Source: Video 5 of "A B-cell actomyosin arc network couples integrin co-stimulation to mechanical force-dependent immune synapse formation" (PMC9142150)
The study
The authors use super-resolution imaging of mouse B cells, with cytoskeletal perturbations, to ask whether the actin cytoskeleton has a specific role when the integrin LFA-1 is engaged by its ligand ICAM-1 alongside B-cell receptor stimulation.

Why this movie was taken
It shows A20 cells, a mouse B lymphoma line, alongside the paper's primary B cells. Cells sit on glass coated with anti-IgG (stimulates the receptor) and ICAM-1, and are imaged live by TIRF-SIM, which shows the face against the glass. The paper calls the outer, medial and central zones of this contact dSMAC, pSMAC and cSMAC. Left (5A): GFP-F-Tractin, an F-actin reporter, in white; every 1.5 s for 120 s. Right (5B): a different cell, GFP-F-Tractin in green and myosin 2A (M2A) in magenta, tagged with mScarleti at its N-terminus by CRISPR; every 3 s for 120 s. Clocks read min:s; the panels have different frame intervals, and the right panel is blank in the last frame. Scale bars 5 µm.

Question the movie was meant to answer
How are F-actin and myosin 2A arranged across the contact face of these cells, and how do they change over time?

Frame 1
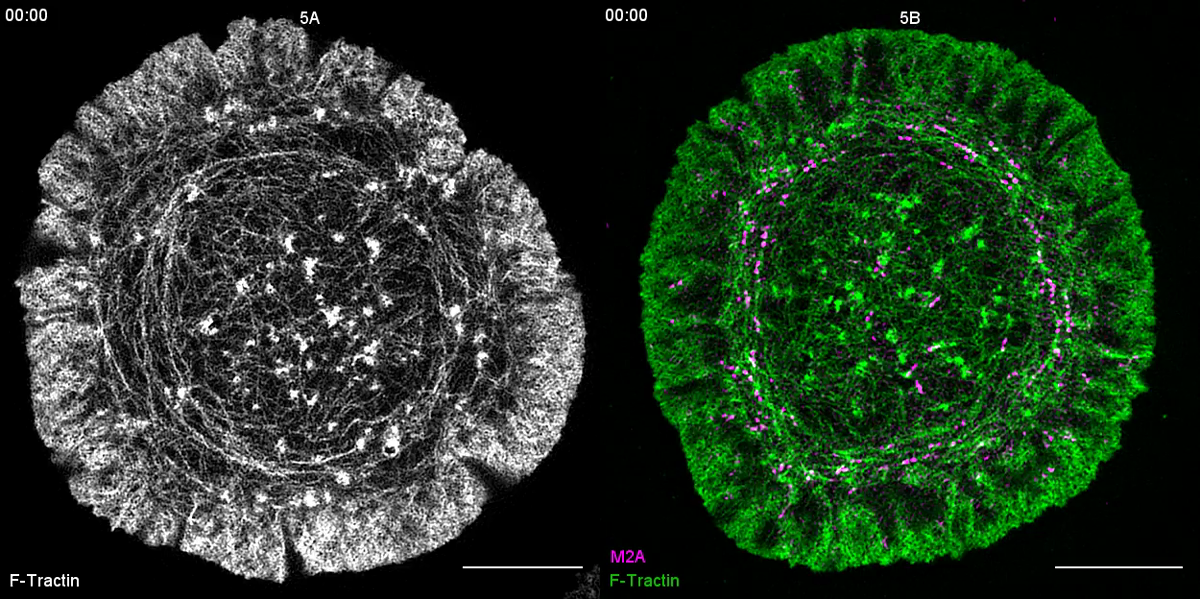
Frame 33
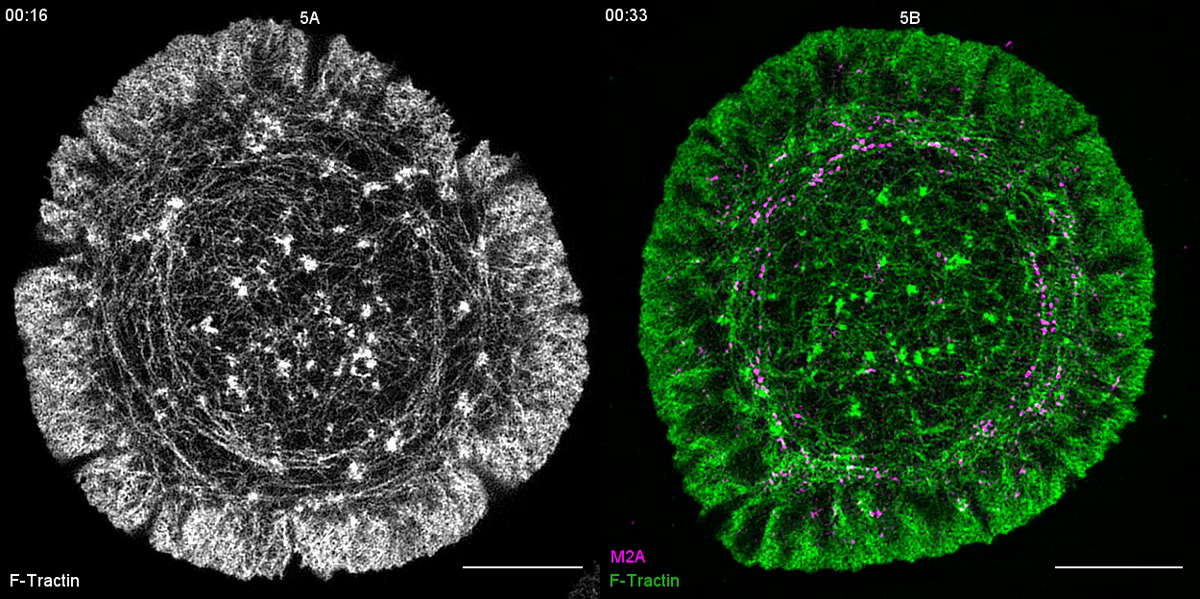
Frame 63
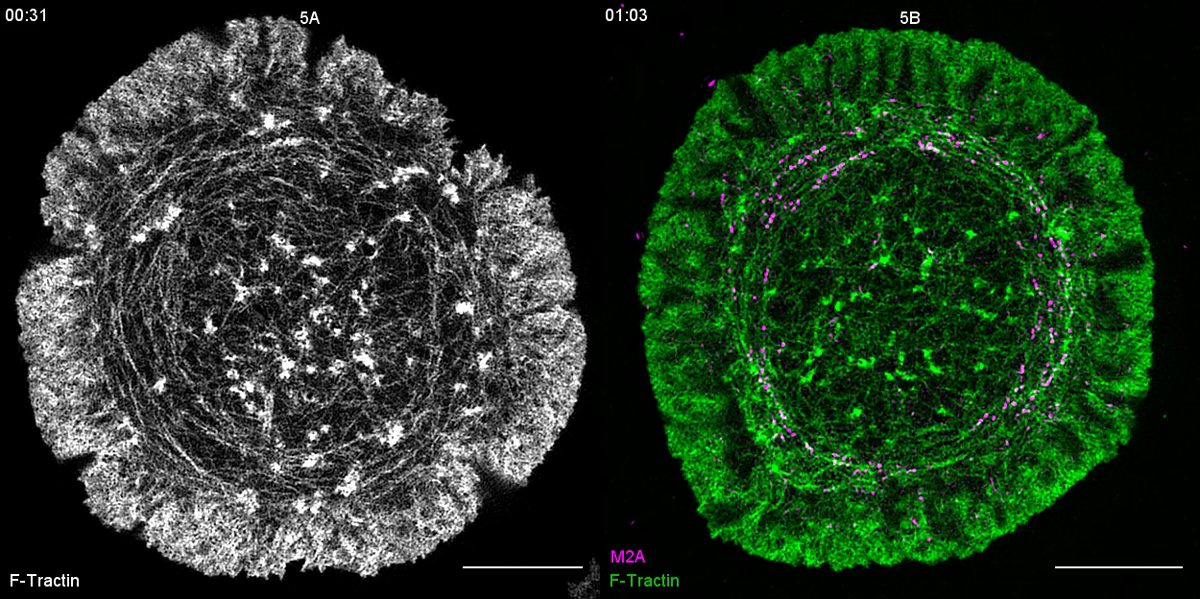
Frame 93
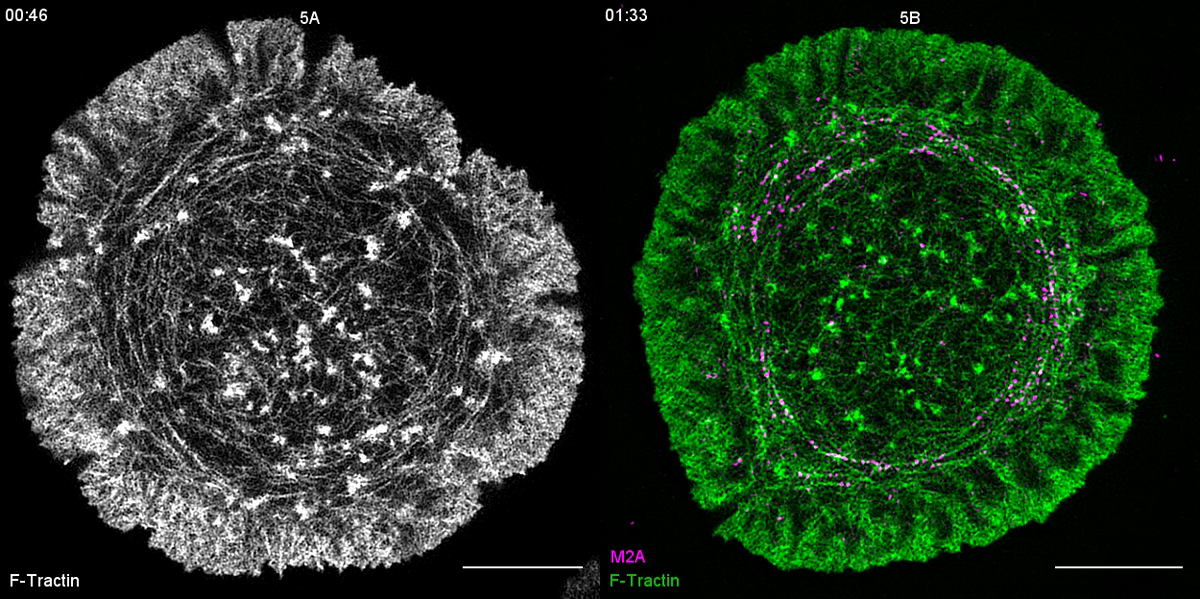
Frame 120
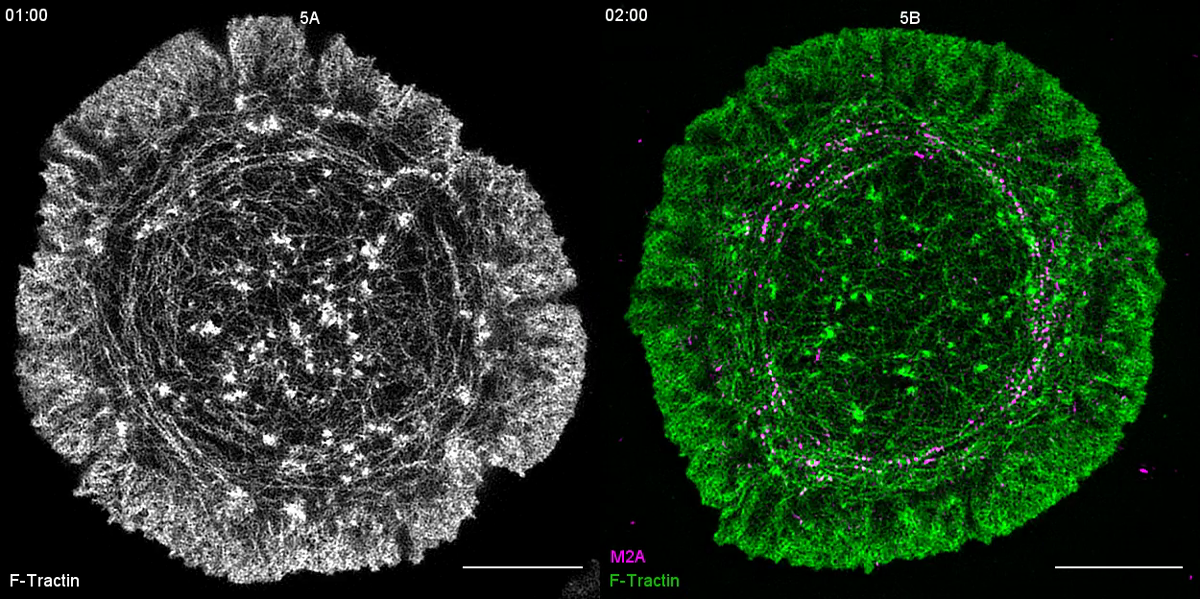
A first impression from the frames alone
A burst of rim-borne myosin 2A appears to seed the replacement contractile arc. The lower arc loses its continuous myosin 2A row by about 00:21–00:33. In the same period the dSMAC just outside it holds many scattered spots. From about 00:39–00:57 a beaded row appears further out than the lost one, and spots in that sector of the rim become sparse. The delay is about what a spot needs to cross the rim at the measured flow speed. Established work in migrating cells shows myosin filaments forming behind the leading edge and riding retrograde flow into arcs. The inference is that myosin arrives in sector-wide pulses, and that each pulse builds a new arc instead of refilling the old one. The notes report the transport and the row replacement separately, but do not link them in sequence.

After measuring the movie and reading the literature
No myosin burst; some filaments ride inward
In one B cell, some myosin filaments ride the inward flow from the rim toward the contractile arc, but there is no detectable rim burst and no rim-to-arc delay, only one stretch of the arc is replaced, and the basic route is already described in the source paper.

The pulse idea fails the tests that could be run. Rim detections in the lower quadrant are flat for the first minute: 122, 117, 133, 126, 118 per 12 s. Births of rim tracks are not clustered by sector and time. Rim and arc signals show no lag above a shuffled null, and an artificial link of 0.3 of the arc's spread would have been found, though one of 0.2 would not. Only three arc refills met a fixed definition; the rim beforehand was ordinary (0.94 of the ring mean, null 0.56-1.52), although two of three were above the mean, so that test decides nothing. The rim becomes sparse only after about a minute, round nearly the whole cell, as myosin signal falls; bleaching is the simplest reading, but is inferred.

The replacement of the arc is real but local. Between about 55 and 90 degrees the row thins and a later row settles about 0.4 um further out; at 95-115 degrees the row is never lost.

The transport half is supported for some filaments. Rim spots move at about 0.08 um/s and slow sharply at the arc. Requiring five points and 0.8 um of inward travel gives 35 rim-born tracks, against none in five rotated controls and none moving outward; six start less than 1.3 um from the edge, 11 reach the arc zone, and four are followed there for four or more points. What share of a row comes from the rim is untested: loose linking gives 6-8 of 19 but its null is as high, and strict linking gives 0-1 of 19. Whether these filaments seed a row is also untested; photoconversion would be needed.

One of two other cells, the primary cell of Video 6, shows new outer rows starting at about 1-1.5 um depth and drifting inward while brightening, clear in about 2 of 12 sectors (enlarged in Video 7). It has no rim-to-arc lag. Video 11 shows no clear case.

The source paper already says that peripheral filaments appear near the rim boundary, move in, align with newly forming outer arcs and merge, continually. Its A20 myosin figure is a still, apparently of this same cell; its other A20 figures opened show actin only. Fibroblast work describes a related route. What is left is a small, one-cell observation: single filaments riding the branched rim in an A20 cell.

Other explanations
1. Sector-wide pulses, each building a new arc (about 5%). For: transit of about 30 s for 2.4 um at 0.08 um/s is compatible; 2 of 3 refill events had rim signal above the ring mean. Against: flat counts, no clustering, no lag; 70-80 deg refilled at 84-96 s after a steady decline nearby (70-95 deg: 32, 31, 33, 26, 23, 23, 20, 11); 60-90 deg kept about 5-7 rim spots per frame to about 75 s while its row stayed sparse.
2. Row members assemble in place, rim spots incidental (about 10%). For: most row spots first become detectable in the arc zone; the 75-80 deg line starts abruptly near 3.9 um; only 4 tracks are followed well into the arc zone. Against: individual streaks join the row at 90-95 and 105-110 deg, and 11 tracks reach the arc zone against 0 in the null.
3. Lateral extension of the surviving 95-115 deg row (about 5%). For: row onset looks later from about 100 deg (~20-30 s) to 70-75 deg (~80 s), read by eye. Against: one case, no fitted front, no visible sideways travel.
4. Bleaching or loss of dim spots: favoured only for the late rim sparseness; not separately measured against a bleaching control. It does not explain local row loss while neighbouring rows persist.

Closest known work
Nearest: PMC9142150 (source; opened, passages and figures): same - peripheral M2A filaments move in and form new outer arcs, continually; differs - primary cell, filaments start near the boundary and grow into clusters, no pulses. Left as new: tracked inward ride of single rim filaments in one A20 cell.
PMC3396643 (opened, passages; fibroblasts): same - NMII filaments flow back and coalesce, and concave arcs at the lamellipodial base recruit NMII; differs - NMII typically not detected in lamellipodia; blebbistatin washout.
PMC5560663 (opened, passages; T cells): same - pSMAC actomyosin arcs and two flow zones; differs - no rim-to-arc myosin tracking in passages read.
PMC6917489 (opened, passages; B cells): myosin IIa outside actin foci; no comparable claim in passages read.
PMC4714978 (search abstract only): arcs fuse during centripetal flow.
Beach et al. 2017, cited by the source, was not found by search and not opened.

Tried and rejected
Loose spot linking as proof of origin: nulls match the data. Strict linking with 0.12-0.15 um: rim-born tracks exceed null (13-45 against 0-0.3), but simple rim-to-arc counts barely do (2-14 against 2-9); only adding >=5 points and >0.8 um inward travel separates them (11 against 0). Rim/arc cross-correlation: nothing in 5B; its within-rim control is only marginal (r 0.21, null 95% 0.19, +12 s), so power was checked by injection. Video 6: rim to 2.6-3.6 um is negative at every lag from 0 s up; rim to 3.6-4.6 um peaks at 0.15 near zero lag, below the null 95% of 0.18. F-Tractin pre-pattern under the new row: no answer by eye. Sectors 220-320 deg were left out of lag, event and final track tests because of a label and an edge shift. Video 11: no clear outer-row birth, a weak test with a one-frame mask.

